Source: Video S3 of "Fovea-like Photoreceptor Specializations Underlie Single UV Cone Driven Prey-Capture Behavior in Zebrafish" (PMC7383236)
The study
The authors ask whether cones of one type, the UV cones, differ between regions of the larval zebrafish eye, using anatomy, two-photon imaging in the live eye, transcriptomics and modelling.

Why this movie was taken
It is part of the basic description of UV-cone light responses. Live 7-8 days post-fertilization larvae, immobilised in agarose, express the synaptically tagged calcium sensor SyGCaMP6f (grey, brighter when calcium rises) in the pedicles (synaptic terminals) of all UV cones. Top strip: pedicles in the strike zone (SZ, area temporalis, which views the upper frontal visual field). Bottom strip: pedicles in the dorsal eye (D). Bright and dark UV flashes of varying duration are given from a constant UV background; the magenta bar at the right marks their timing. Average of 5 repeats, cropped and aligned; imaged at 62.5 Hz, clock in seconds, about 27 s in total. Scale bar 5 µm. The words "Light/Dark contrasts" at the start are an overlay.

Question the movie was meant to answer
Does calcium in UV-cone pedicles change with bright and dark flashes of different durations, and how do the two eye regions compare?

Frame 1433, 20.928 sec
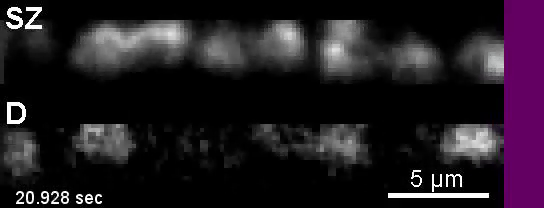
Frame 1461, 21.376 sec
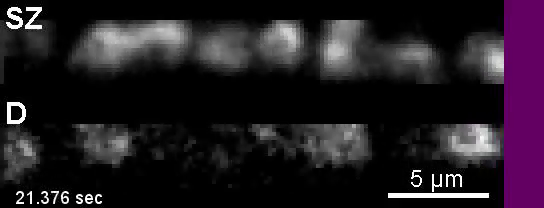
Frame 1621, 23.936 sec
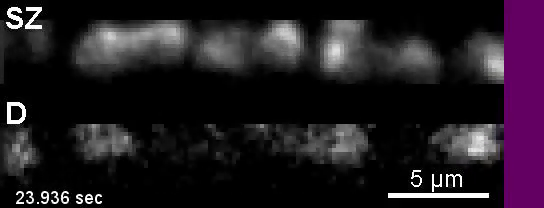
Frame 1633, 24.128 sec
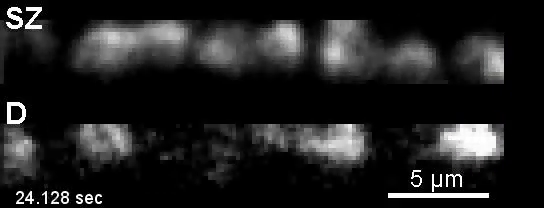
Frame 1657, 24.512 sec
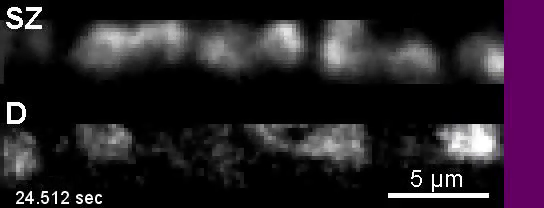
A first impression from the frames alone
Strike-zone dark responses are small but scale with duration about as steeply as dorsal ones, so a hard ceiling is doubtful. Seen: between these two dark flashes the strike-zone rise grows from about 5% to 15% and the dorsal rise from about 44% to at least 120%, close to a threefold increase in both. Inference: a terminal already near a calcium or sensor ceiling should show compressed growth as darkness lengthens. Similar relative growth fits a lower gain better, for example a shallow part of the voltage-calcium curve, feedback, or slow phototransduction shut-off that lets only a little cGMP recover before light returns. This weakens the notes' preferred explanation of limited upward range, and it reopens slow filtering, which can shrink brief dark responses without any late growth. Caution: strike-zone rises near 18 and 21 s were similar, so the scaling rests mainly on the last pair.

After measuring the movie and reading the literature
Strike-zone dark responses are small, not capped
In the part of the fish eye used to spot prey, UV cones brighten only a little during very short darkness, but more when darkness lasts longer, so they had not hit a hard limit; the paper's own graph already shows this, and shows dorsal cones growing even more.

UV cones raise synaptic calcium in darkness. The first reader saw strike-zone and dorsal terminals both respond about three times more to the last dark flash than to the one before, and argued that a terminal near a calcium ceiling could not do this.

What cannot be tested here comes first. Separating limited headroom from low gain needs calibrated fluorescence limits, single trials and photocurrents on this background. None are available.

Growth is seen. From 100 to 200 ms of darkness the response rises in 6 of 6 strike-zone and 4 of 4 dorsal regions of one averaged recording each. Means go from 5.2% to 16.4% and from 41% to 105%, without lateral motion. Equal steepness is not established. Five of six strike-zone ratios lie between 1.5 and 2.7, while the three less-clipped dorsal regions give 3.1. The brightest dorsal pedicle is clipped in over half its pixels. From 50 to 100 ms only 2 of 6 strike-zone regions grow, against 4 of 4 dorsal, although strike-zone light responses are neatly graded.

The paper's graph is the better test. Across 29 strike-zone and 23 dorsal recordings, read by eye, growth is about 2.5 to 3.2-fold against 3.6 to 4.8-fold, and the strike-zone share falls from about 0.73 to 0.48. Relative compression is present.

The reader is right that no hard ceiling was reached: in the whole-eye movie a long dark step lifts 3 of 3 strike-zone sectors well past 15%, at least 38% even with clipped pixels. That is one movie with a brighter background. The paper proposes a raised baseline, not a hard stop, and a soft saturation curve allows two- to fourfold growth. Growth alone therefore cannot reject limited headroom.

Several results go against headroom as the whole answer. The toy curve over-predicts the strike-zone rise. Ventral cones combine low baseline with small dark responses. With added coloured light, strike-zone and dorsal long-dark rises are similar, and in UV alone the strike zone climbs later, which favours slow filtering. Against slow filtering, the two regions respond alike at 20 and 50 ms, and the group's 2021 paper reports similar rise and slightly earlier strike-zone onset.

My reading is reduced soft headroom from a raised baseline, about 55% likely as the main cause, perhaps with lower gain. The mechanism is inferred. The duration dependence is already plotted in the source paper, and this movie is too limited to overturn its account.

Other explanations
1. Hard ceiling at ~15% (under 5%). Against: 3 of 3 SZ sectors in Video S5 pass it (brighter background, ~1 s frames); large SZ long-dark responses in Fig 6D-F.
2. Pure lower gain with constant SZ/dorsal ratio (about 20%). For: movie mean ratios overlap; toy headroom over-predicts the SZ rise; ventral cones show small responses with low baseline. Against: population ratio falls with duration, 20 and 50 ms dark responses are about equal in SZ and dorsal. Gain on top of headroom remains open.
3. Slow phototransduction shut-off or slow filtering (about 10%). For: SZ light-flash recovery is slow (Fig 4B); in the UV-only long dark step SZ still climbs late (mid to last +43 to 62, 56 to 83, 88 to 131%) while dorsal is nearly flat (144 to 152, 175 to 188, 134 to 141%). Against: slowing should hurt the shortest darks most, but SZ/dorsal is best there; the 2021 reanalysis (n=13 SZ, 22 dorsal) finds similar rise, slightly EARLIER SZ onset and faster decay after the 200 ms dark flash; the authors' model gives slightly faster SZ recovery.
4. Horizontal-cell feedback (about 5%). Against: CNQX did not lift the dorsal index and slightly moved SZ toward light. Not tested for these dark flashes.
5. Display clipping as the source of matched growth (contributory, likely): lowers apparent dorsal growth toward the SZ value.

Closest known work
PMC7383236 (source, opened): same stimulus and cells; plots the duration dependence in Fig 3C-F. Nothing in the observation is new; only the ceiling-versus-gain argument is left, and these data do not decide it.
PMC8318593 (eLife 2021, opened): nearest other paper; reanalyses the same 200 ms dark-flash SyGCaMP6f data; similar rise, slightly earlier SZ onset, faster SZ than dorsal decay. Addresses the slow-filter rival; in the passages read it does not compare dark durations.
PMC9300210 (goldfish cones, passages opened): phototransduction gain higher for strong negative contrasts. General cone dark bias; passages read contain no regional comparison or calcium-ceiling test.
PMC12008237 (zebrafish photoresponses, not opened, abstract opening only): suction recordings by cone subtype.

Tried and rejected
A fixed ~190-380 ms window gave ratios 3.8 (SZ) and 4.75 (dorsal) but missed the early 100 ms dorsal peak; replaced by stimulus-locked and best-peak windows. A null estimate in a check failed (NaN) and was redone. Two Video S5 scripts crashed before the working one; its sector masks include some soma and background, bright SZ pixels are clipped, and the unclipped pixels are the dimmer ones, so values are approximate. Positive control: SZ light responses -8, -18, -30, -44% for 20 to 200 ms are clearly graded, so the flat 50-to-100 ms SZ dark step is not a general failure of the measurement. Kept frames are 64 ms apart, so peaks are undersampled. Bootstrap intervals reflect frame noise within one recording, not variation between fish.

